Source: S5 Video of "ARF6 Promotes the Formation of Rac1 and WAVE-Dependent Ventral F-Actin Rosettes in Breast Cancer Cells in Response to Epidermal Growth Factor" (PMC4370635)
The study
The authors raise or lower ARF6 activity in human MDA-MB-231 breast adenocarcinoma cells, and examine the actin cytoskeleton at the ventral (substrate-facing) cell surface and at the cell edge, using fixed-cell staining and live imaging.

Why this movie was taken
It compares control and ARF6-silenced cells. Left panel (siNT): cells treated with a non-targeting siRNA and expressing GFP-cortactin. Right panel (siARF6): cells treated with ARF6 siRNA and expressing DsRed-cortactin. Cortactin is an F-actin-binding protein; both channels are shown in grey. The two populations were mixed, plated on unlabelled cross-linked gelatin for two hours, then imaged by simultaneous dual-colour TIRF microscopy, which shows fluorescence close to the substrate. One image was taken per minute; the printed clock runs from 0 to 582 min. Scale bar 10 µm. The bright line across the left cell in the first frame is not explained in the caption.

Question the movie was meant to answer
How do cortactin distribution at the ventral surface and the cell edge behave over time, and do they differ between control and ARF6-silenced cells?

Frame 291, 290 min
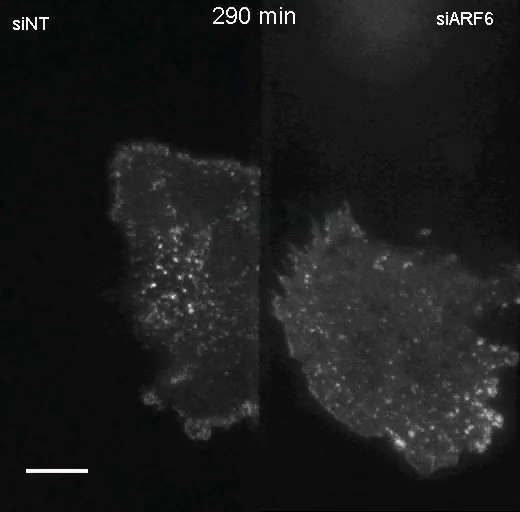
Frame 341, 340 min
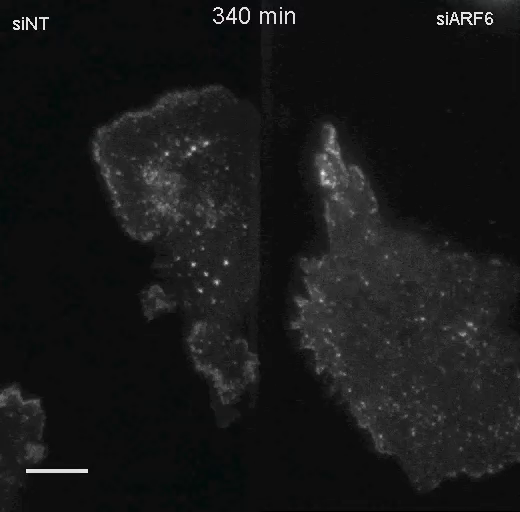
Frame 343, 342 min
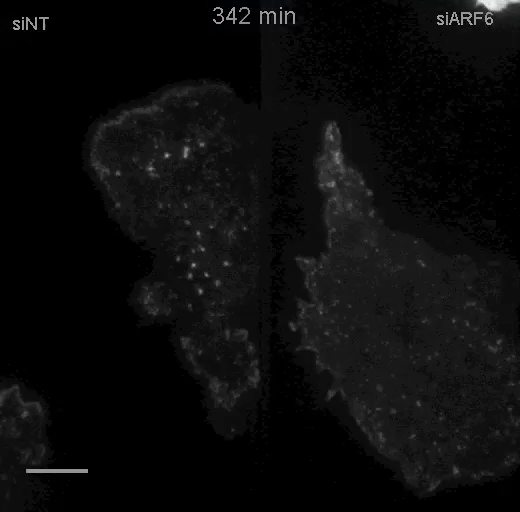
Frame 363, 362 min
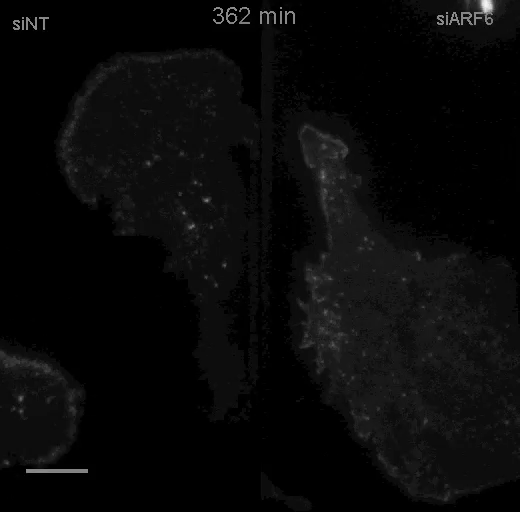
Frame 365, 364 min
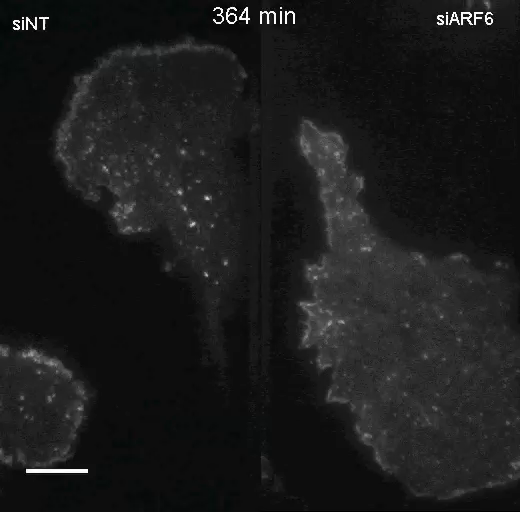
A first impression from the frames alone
Fine cortactin fields ignite under control cells, spread as arcs and can arrive at the margin as a new rim. Seen: dense fields of fine cortactin appear in the interior, shift or open into arcs and disperse within minutes (80-87, 317-325 and 374-392 min). One ends as a rim on a bulging flank, and another lies along the margin that becomes the new front. In the silenced cell, dense cortactin mostly stays near an edge and I saw no comparable field crossing the interior. Known: Arp2/3-dependent actin waves travel on the ventral membrane of other mammalian cells, and Rac-driven ruffling can need ARF6. Inference: the fields could be an excitable Rac/WAVE actin wave that seeds protrusions from inside the cell, with ARF6 lowering its ignition threshold. This would be a different defect from losing invadopodia. A clathrin or endosome burst, or a change in membrane-to-gelatin distance, could look similar.

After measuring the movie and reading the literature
Known ARF6-dependent actin waves under control cells
Patches of an actin-binding protein really do flare up under the control cells, open outward and in one of three examples merge with the cell edge, but these are the ARF6-dependent "ventral rosettes" that the source paper itself describes, counts and links to protrusion.

The first reader's fields are real: all three named events are there. In control cells, dense fields of fine cortactin appear at the ventral surface, grow, open and disperse within minutes. The clearest begins at frames 317-319 over a cluster of bright puncta. The median of a box there doubles, from 37 to 72 grey levels above background, while a reference area of the same cell stays flat. The field then empties from within and by frame 326 is a rim on a bulging flank, about 3 µm out; the lobe has withdrawn by 331. Most bright puncta stay in place, 10 of 14 against 2.6 by chance, which argues against a focus change or a vesicle burst. The second field (about 374-392) curves into a crescent, and the third (79-90) grows from 18 to 145 µm2 as an arc. Both lie behind a rim that already existed, so only one of three events brings a new rim.

In the silenced cell, dense cortactin in the frames inspected is coarse and near an edge or in a narrow tip. My automatic detector does not settle the comparison: calls were more frequent in the control (12.0 against 5.2 per 1000 µm2.h), but the area-time fraction was higher in the silenced panel (0.043 against 0.031), and both contain segmentation errors. The difference between conditions therefore rests on the paper's count, 47 control and 21 silenced cells, not on mine.

Comparable fields are seen in all five other movies opened: control cells of S6, hyperactive ARF6 in S1 and S2, EGF in S7 and active Rac1 in S8. DsRed-cortactin shows them too, so the label alone does not hide them.

The proposed reading, a Rac- and WAVE-linked wave promoted by ARF6 and tied to protrusion, is the source paper's message. The text describes waves that expand, disassemble in minutes and often merge with the edge, and cites this movie for their loss after silencing. Figure 2 plots frequency and correlation with protrusion; Figures 3 and 5 supply Arp2/3, WAVE2, Nap1 and Rac1; S2 Fig adds adhesion markers. Similar ventral waves were known in U2OS cells. The molecular evidence comes mostly from ARF6T157N cells, so its transfer to these control fields is inference.

Untested are excitability, a lowered threshold and causation of the edge. The small leftover, a wave passing over puncta without removing them, is one event. The finding is correct and belongs to the paper.

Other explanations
1. Change in membrane-to-gelatin distance or focus, about 3% as main cause. Against: the local box doubles while a reference box in the same cell is flat, and the field hollows into a rim; true defocus (frame 87) blurs everything. Not fully testable without a membrane marker.
2. Clathrin or endosome burst, about 2%. Against: the field opens while most bright puncta hold position (10 of 14 v 2.6 by chance); WASH knockdown leaves rosettes in ARF6T157N cells.
3. Invadopodia turnover, under 2%. Against: same puncta persistence; the paper sees no gelatin degradation at ARF6T157N rosettes in most cells, but a quarter of degradative cells had diffuse degradation.
4. Ruffle or lamellipodial actin moving back from an existing front: possible for 79-90, unlikely for the interior onset at 374.
5. Fluorophore confound (GFP control, DsRed silenced): DsRed-cortactin does show these fields in S1, S2, S7 and S8, so the label does not hide them altogether; sensitivity was never matched.

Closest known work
PMC4370635 (source, opened): same movie, same structure, same ARF6 comparison, same Rac1/WAVE pathway, same proposed link to protrusion. Left over: only the words 'excitable' and 'threshold', and the per-event order of wave and rim in control cells.
PMC3206032 (opened): ventral F-actin waves in U2OS cells by TIRF, mean 1.61 µm/min, followed by integrin waves lasting 6.9 min. Same kind of wave and similar duration; differs in cell type, no ARF6 there in the passages read, arising independently of the cell edge; our one front was slower, about 0.5 µm/min.
PMC7177560 (abstract only): reconstituted ARF6 with Rac1 recruits WAVE complex and triggers actin assembly; no waves in cells.
The source also cites waves induced by active ARF1/ARF6 in HeLa and Beas-2b and Nap1 waves in neutrophils (not opened).

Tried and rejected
The first static detector counted standing puncta and failed on mis-segmented frames; dropped. The second, time-based, found the three visible events but has many mask and movement errors in both panels, and its two summaries disagree (event rate higher in siNT, area-time fraction higher in siARF6), so it is not used as proof. Defocus, rescaling and repeated frames checked: no near-duplicates, but global rescaling and single blurred frames exist. Several candidate calls in the silenced cell were viewed and were edge ruffles or near-edge puncta. 'Puncta persist throughout' was tested and narrowed to 'most persist'. Literature searches gave no closer separate report.

